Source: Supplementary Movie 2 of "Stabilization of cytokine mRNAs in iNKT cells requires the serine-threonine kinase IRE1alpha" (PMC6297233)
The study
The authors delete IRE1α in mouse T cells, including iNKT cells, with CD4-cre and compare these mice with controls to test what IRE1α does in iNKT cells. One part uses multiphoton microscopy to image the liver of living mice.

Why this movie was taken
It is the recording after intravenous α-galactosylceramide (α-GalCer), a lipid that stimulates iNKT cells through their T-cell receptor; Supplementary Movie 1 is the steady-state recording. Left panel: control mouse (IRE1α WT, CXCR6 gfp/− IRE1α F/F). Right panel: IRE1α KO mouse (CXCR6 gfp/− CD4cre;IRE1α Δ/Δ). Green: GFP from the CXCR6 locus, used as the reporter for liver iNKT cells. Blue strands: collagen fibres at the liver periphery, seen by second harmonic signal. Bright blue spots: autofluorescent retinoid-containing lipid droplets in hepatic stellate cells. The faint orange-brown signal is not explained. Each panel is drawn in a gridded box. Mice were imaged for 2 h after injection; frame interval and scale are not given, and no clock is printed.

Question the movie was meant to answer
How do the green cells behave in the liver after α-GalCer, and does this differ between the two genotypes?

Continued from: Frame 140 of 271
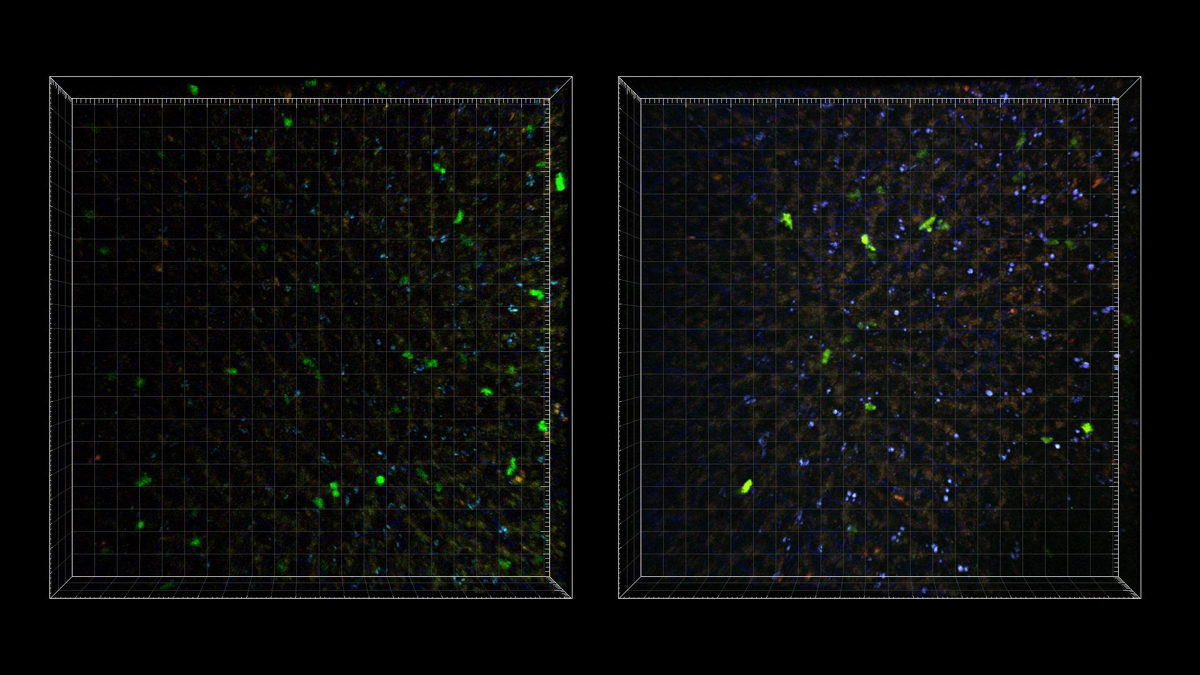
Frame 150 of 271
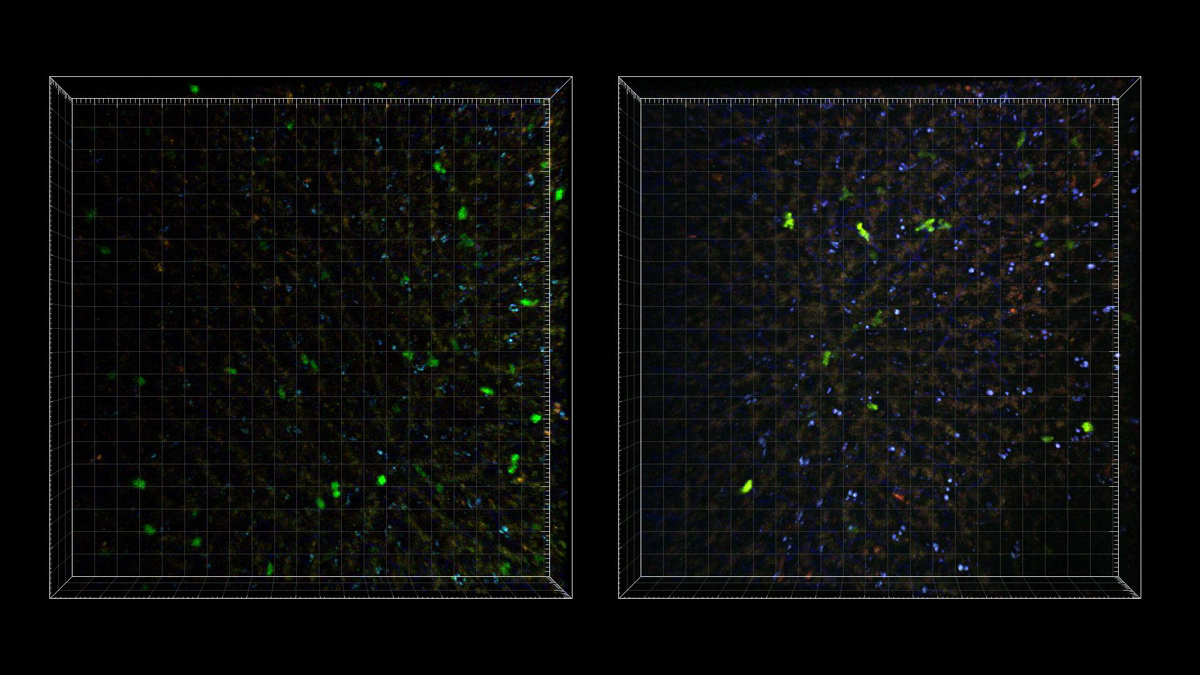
Most CXCR6-GFP cells in both livers remain held in place, and the shape cycle of arrested cells continues: some round up while others stretch to explore. In the control, one bright edge cell bends, then flattens into a long profile and advances by about a cell length toward nearby, stationary stellate droplets. The edge cell below it does the opposite, gathering into a compact sphere as it shifts by about a cell length. This mix suggests each cell regulates adhesion and actomyosin contraction separately, perhaps according to its local CD1d contacts. The dim patroller continues for one to two cell lengths. A GFP cell also appears at the lower edge, brightening over several minutes, which fits crawling up through depth better than capture from blood.

In the knockout, the rod-shaped cell re-extends and shifts about a cell length, so its earlier rounding was a temporary contraction. The forked cell narrows in place. The former crawler stays with its two neighbours, so its halt has so far lasted about five minutes, which fits a shared stopping site without proving contact. IRE1α still appears unnecessary for reshaping after arrest.

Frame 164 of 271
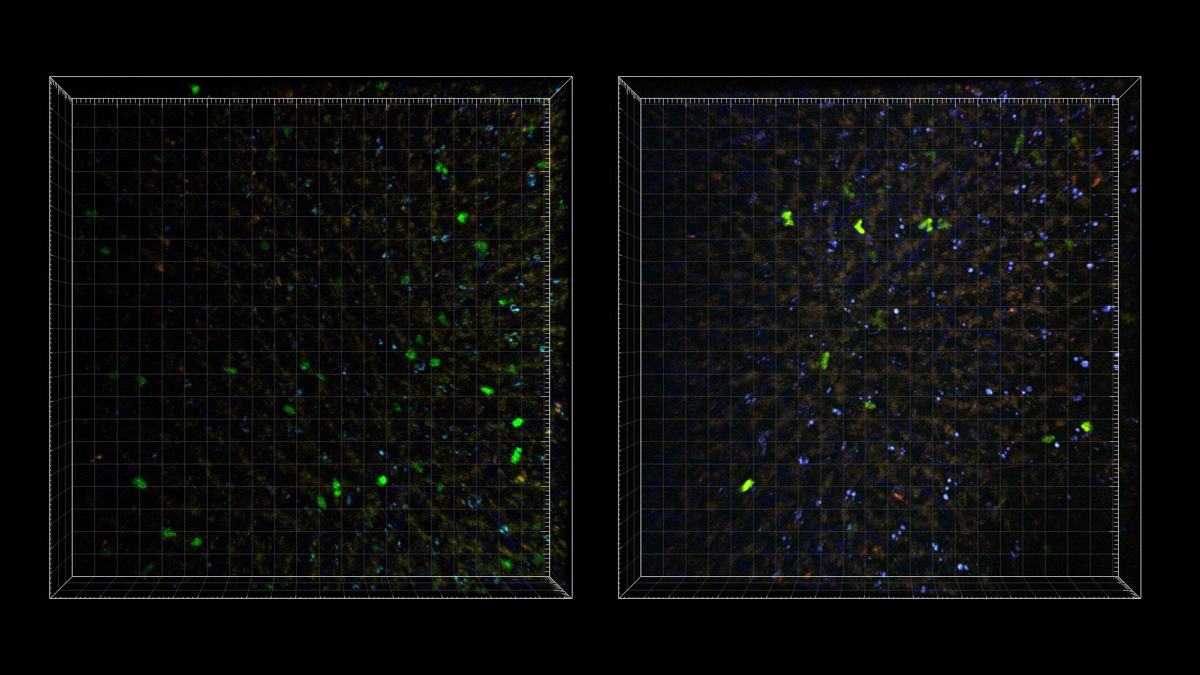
Arrest still dominates, but over this interval the crawling is mostly in the control, while the knockout cells remodel in place. The dim control patroller travels about three cell lengths, and another dim cell slips out from a stationary pair and follows a similar heading for one to two. Near the lower corner, a cell that has been creeping in from the edge covers about two cell lengths and closes on a stationary neighbour. One edge cell flattens out of its sphere and advances about two cell lengths. The stretched edge cell slides about two cell lengths past the stellate droplets, shrinking and dimming but still visible, while the outermost bright cell dwindles until almost gone, probably leaving the imaged depth. The lower-edge newcomer crawls about two cell lengths and out of the field, so it was a passing patroller rather than a recruit.

In the knockout, the rod-shaped cell folds into a bent form, the former crawler stays compact beside its neighbours, and a central cell lengthens. Their actomyosin remains active, but adhesion probably keeps them in place. Since knockout cells crawled earlier, this imbalance may be chance among few cells.

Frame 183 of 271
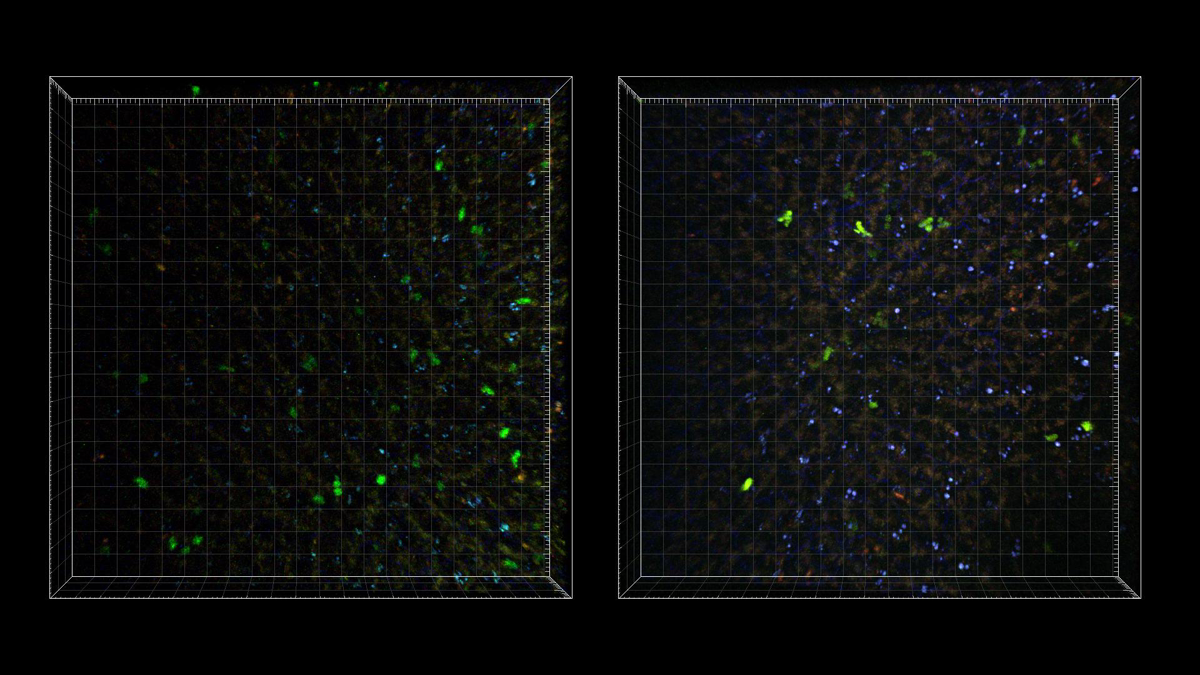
Two speeds of behaviour now separate: slow crawlers, and GFP cells that appear only fleetingly. In the control, a bright cell is visible for two time points in one part of the upper field, then another, or the same one, many cell lengths away, and neither stays. In the knockout, a GFP profile broken into stripes beside the rod-shaped cell lasts a single time point, as expected of a cell moving during the scan. Blood flow probably carried them, with at most brief adhesion, so antigen does not capture every passing CXCR6-GFP cell, some of which may not recognise α-GalCer.

Among the slower movers, the control's dim patroller crawls another three cell lengths. The edge cell that had dimmed beside the stellate droplets brightens, lengthens and slides back past them by about two cell lengths, and a bright cell below it creeps inward one to two, leaving its neighbour behind.

In the knockout, the rod-shaped cell opens from a bent form into several projections with little net travel, and the forked cell spreads in place. Protrusion thus remains active without IRE1α, and transient passers-by occur in both livers.

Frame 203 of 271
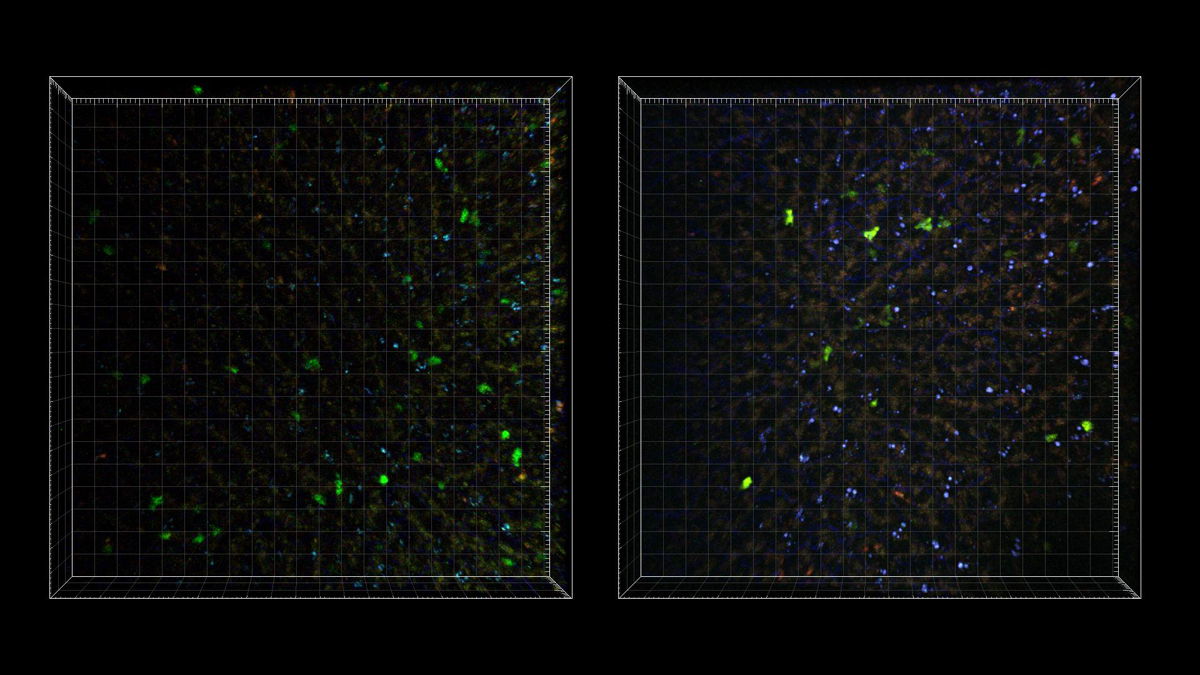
Most CXCR6-GFP cells remain arrested, but several control movers reverse course. The dim patroller, after its long run, turns and crawls about three cell lengths back, with a second dim cell moving alongside in the same direction, perhaps in a parallel sinusoid. The edge cell that had slid past the stellate droplets hovers, then crawls back over them by about two cell lengths, shrinking and dimming as it goes. Since the droplets stay put, this is active back-and-forth patrolling, with probable movement in depth.

Elsewhere in the control, a dimmer cell that had been stationary creeps about two cell lengths toward a small lower group, whose members themselves spread apart, and another closes on its brighter neighbour until their profiles nearly merge. They may share a vessel or an antigen-bearing cell, but overlap does not prove contact. So an earlier halt need not be permanent.

In the knockout, one bright upper cell swings its arms, gathers, then re-spreads after advancing about a cell length; the other draws into a narrow, compact body. Most others barely move. Travel again looks greater in the control, but the sample remains too small to attribute it to IRE1α.

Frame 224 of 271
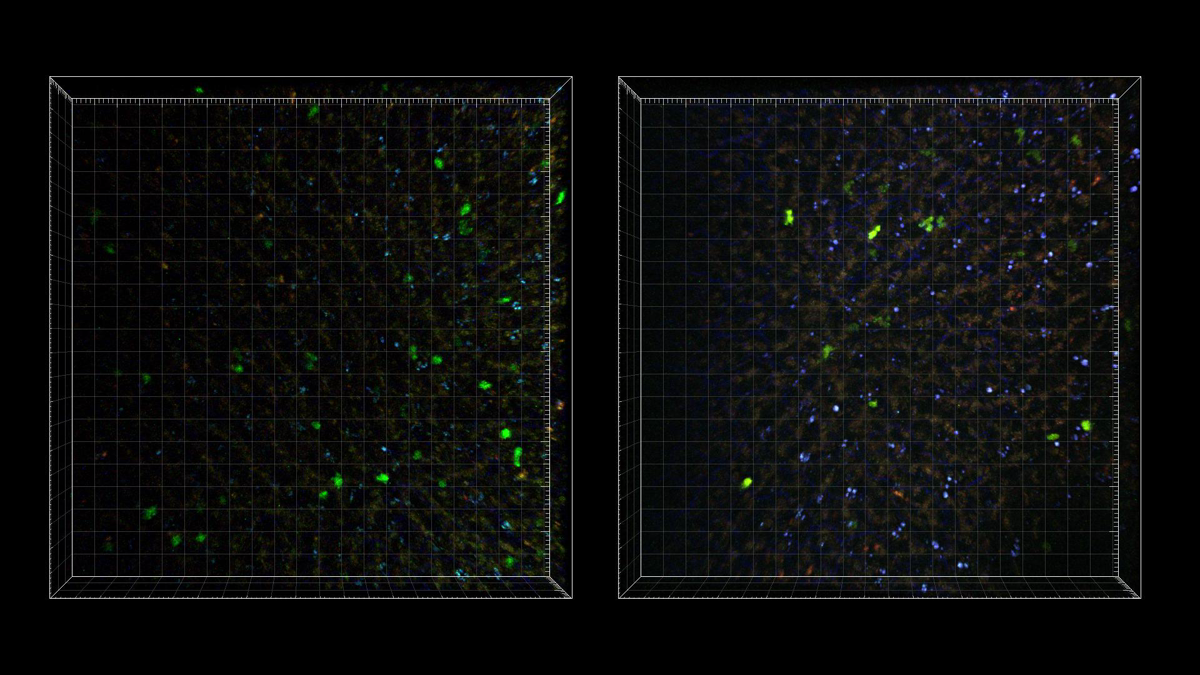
Arrest still holds for most CXCR6-GFP cells, and two control crawlers meet. The cell by the stellate droplets moves away about a cell length and dims, while a second cell comes in from the field's edge and crawls about four cell lengths to it. Around frame 217 their profiles touch end to end, and from then on a single, brighter profile sits next to the droplets. They have probably overlapped in one sinusoid, so the apparent return to the droplets may belong to the newcomer. The dim cell that had nearly merged with its bright neighbour shifts to below it and separates, so any contact was temporary. A mid-field cell creeps about two cell lengths, and a dim cell near the upper edge brightens gradually and crawls two to three, as if rising through depth. A bright cell at the field's edge appears, vanishes and reappears.

In the knockout, the bright upper cell that had spread its arms lengthens into a narrow body and a central cell stretches and then shortens, with little net travel. Control cells still travel more, but the knockout's active shape changes argue against a general cytoskeletal failure without IRE1α.

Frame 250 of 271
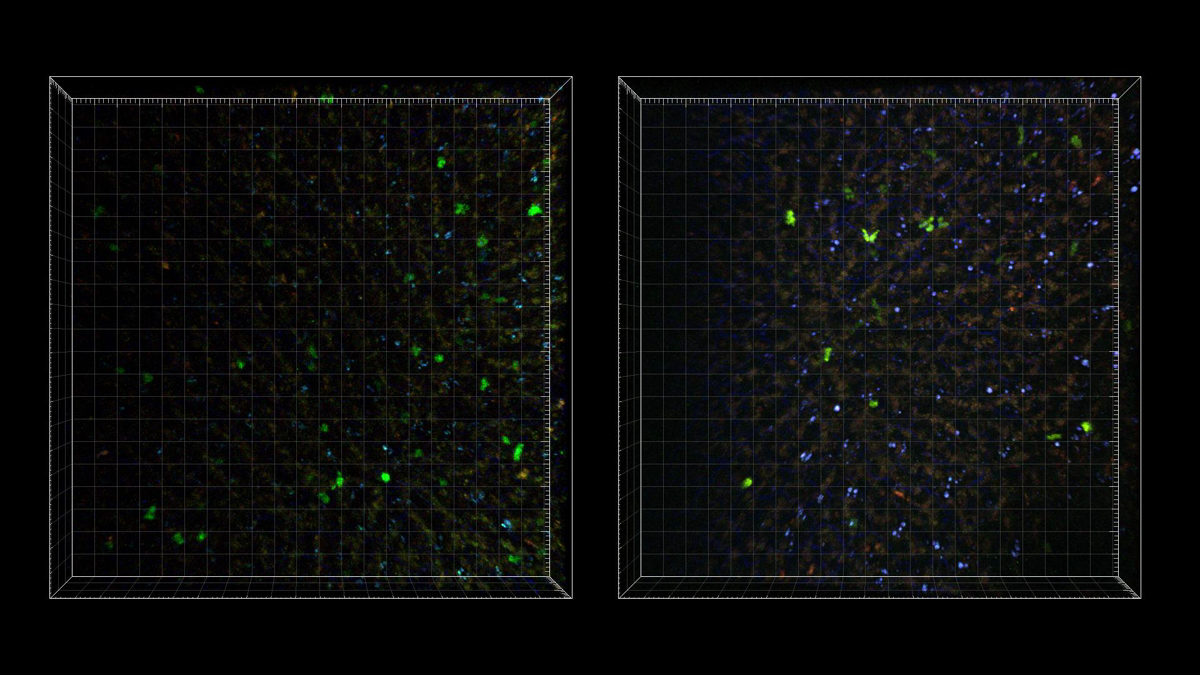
Arrest still holds for most CXCR6-GFP cells late in the recording, but some control cells crawl persistently. The bright cell at the control field's edge moves inward about three cell lengths, advancing in most steps past stellate droplets that stay put, and ends broader. Such directed travel suggests weaker engagement with CD1d, or a cell that never recognised α-GalCer. The dim cell that had separated from its brighter neighbour continues away by about two cell lengths, further evidence that their association was transient. By the stellate droplets, the single profile left by two meeting cells stretches, dims and resolves into two small bodies in line, which supports two cells having overlapped. A round lower cell dwindles beside its stationary neighbour, probably leaving the imaged depth.

In the knockout, the narrow upper cell holds its form, then midway folds into a two-armed fork with little net travel, and the trio formed by the earlier crawler stays together. Protrusion without IRE1α thus remains rapid, although translocation is again greater in the control. Differences in local adhesion or in the few cells sampled could explain that.

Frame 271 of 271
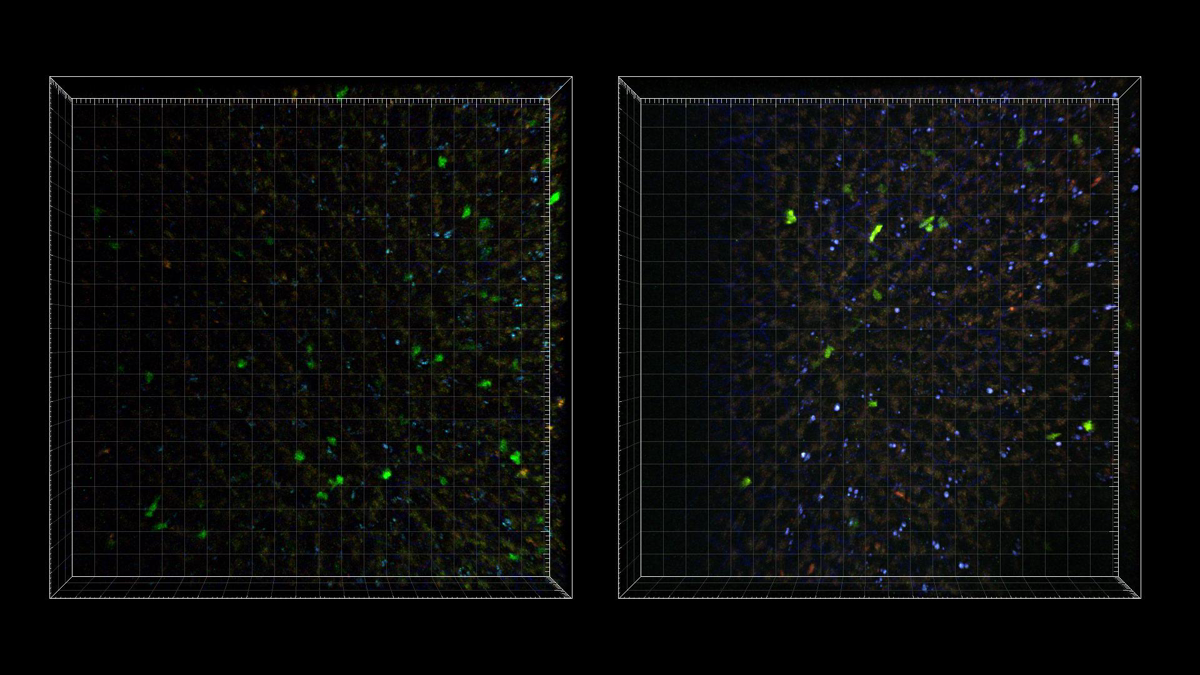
Most CXCR6-GFP cells remain arrested at the end of the recording, but the population is not sealed. In the control, a cell brightens over a few minutes above the small lower group, then creeps about two cell lengths and dims, which fits crawling through the imaged depth better than sudden adhesion from blood. Another is visible only fleetingly at the edge, probably passing in flow. The bright upper edge cell that had crept inward reverses and moves back out by about two cell lengths, and the dim cell that had left its bright neighbour also turns back. Two lower cells converge, perhaps sharing a sinusoid.

In the knockout, the forked cell withdraws its arms into a thin rod with little net travel, while a dim central cell gathers, brightens and creeps one to two cell lengths.

Across the movie, arrest and reshaping persist without IRE1α: most cells followed throughout, 17 of 19 in the control and 7 of 9 in the knockout, never strayed much beyond a cell length. Late travel was greater in the control, but few cells and one mouse per genotype cannot establish an effect, and cytokine secretion remains unseen.

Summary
Liver iNKT cells normally patrol sinusoids. When CD1d presents α-GalCer, T-cell receptor signalling should stop them and trigger cytokine secretion, a load on the ER that IRE1α may help manage. The 271 frames hold only about 117 distinct images per liver, so if they span 2 h evenly the livers were sampled about once a minute. By frame 23 (about 10 min), most CXCR6-GFP cells in both livers held position among stationary stellate droplets. Of the cells followed nearly throughout, 17 of 19 control and 7 of 9 knockout cells never strayed much beyond a cell length. They were not inert: several kept rounding, stretching and forking, so actin remodelling probably continued during arrest. A minority patrolled. A dim control cell crawled steadily for well over ten cell lengths (frames 91–183) past arrested neighbours, then turned back. Two knockout crawlers stopped in view: one around frame 39, the other after roughly ten cell lengths, beside two resident cells at about frame 138, where it stayed. Some cells appeared or vanished through flow or depth. Knockout cell number was flat; the control count rose by about a quarter or more by mid-movie together with a slightly brighter background, so the movie shows neither clear mass recruitment nor mass loss.

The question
The movie answers this partly, and best beside the steady-state recording, whose last images show the same two fields. There, about three quarters of cells in either genotype moved more than a cell length over ten time points, with a typical move of about two cell lengths. After α-GalCer, the typical cell of either genotype moved about a fifth of a cell length. IRE1α is therefore not required for patrolling, for arrest, or for reshaping afterwards. A modest difference remains in the minority: from frame 164 on, 9 of 37 control cells but none of 12 clearly tracked knockout cells strayed more than two cell lengths. Each genotype is one field in one mouse, and knockout cells crawled earlier (frames 1–39 and 101–138), so this could be chance. The control's roughly twofold excess of GFP cells at frame 1 was nearly as large at steady state, so the lipid did not cause it. Without a vehicle injection the movie cannot prove that α-GalCer caused the stop, nor whether antigen or cytokines held it. Cytokine output, where IRE1α may matter most, is not visible.

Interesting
1. Some stopped cells keep exploring a small territory. Two bright upper knockout cells wander and fork yet finish within two cell lengths of where they began, and a control edge cell goes in and out along one stretch (frames 24–150). This could be adhesion to a CD1d-bearing cell. A review describes pseudopod scanning around arrested iNKT cells after stroke and says it was not seen with antigen or cytokines (PMC7527534), so active reshaping here is worth measuring. Confidence is high for the confinement, low for the partner. Test: label Kupffer and endothelial cells, and block CD1d or LFA-1.

2. Behaviour is mixed: most cells stay, a few patrol at the pre-lipid pace, and rare cells appear only fleetingly in both livers. One patroller passed directly over an arrested cell without stopping. Patrollers may lack α-GalCer specificity or have met less antigen. Confidence is high for the mixture, low for the cause. Test: add a calcium or Nur77 reporter, and identify iNKT cells by CD1d-tetramer staining of the same tissue afterwards.

3. Crawlers sometimes stop beside cells that are already arrested, as in the upper knockout trio (from frame 138) and a lower control pair (from about frame 164), while other meetings are brief, as when two control cells met beside stellate droplets (frame 217) and later separated. Cells may share an antigen-presenting cell, a local chemokine cue or simply a vessel. Confidence is moderate for the stops, low for the cause. Test: track in 3D with labelled vessels, compare with randomised positions, and block CXCR3.

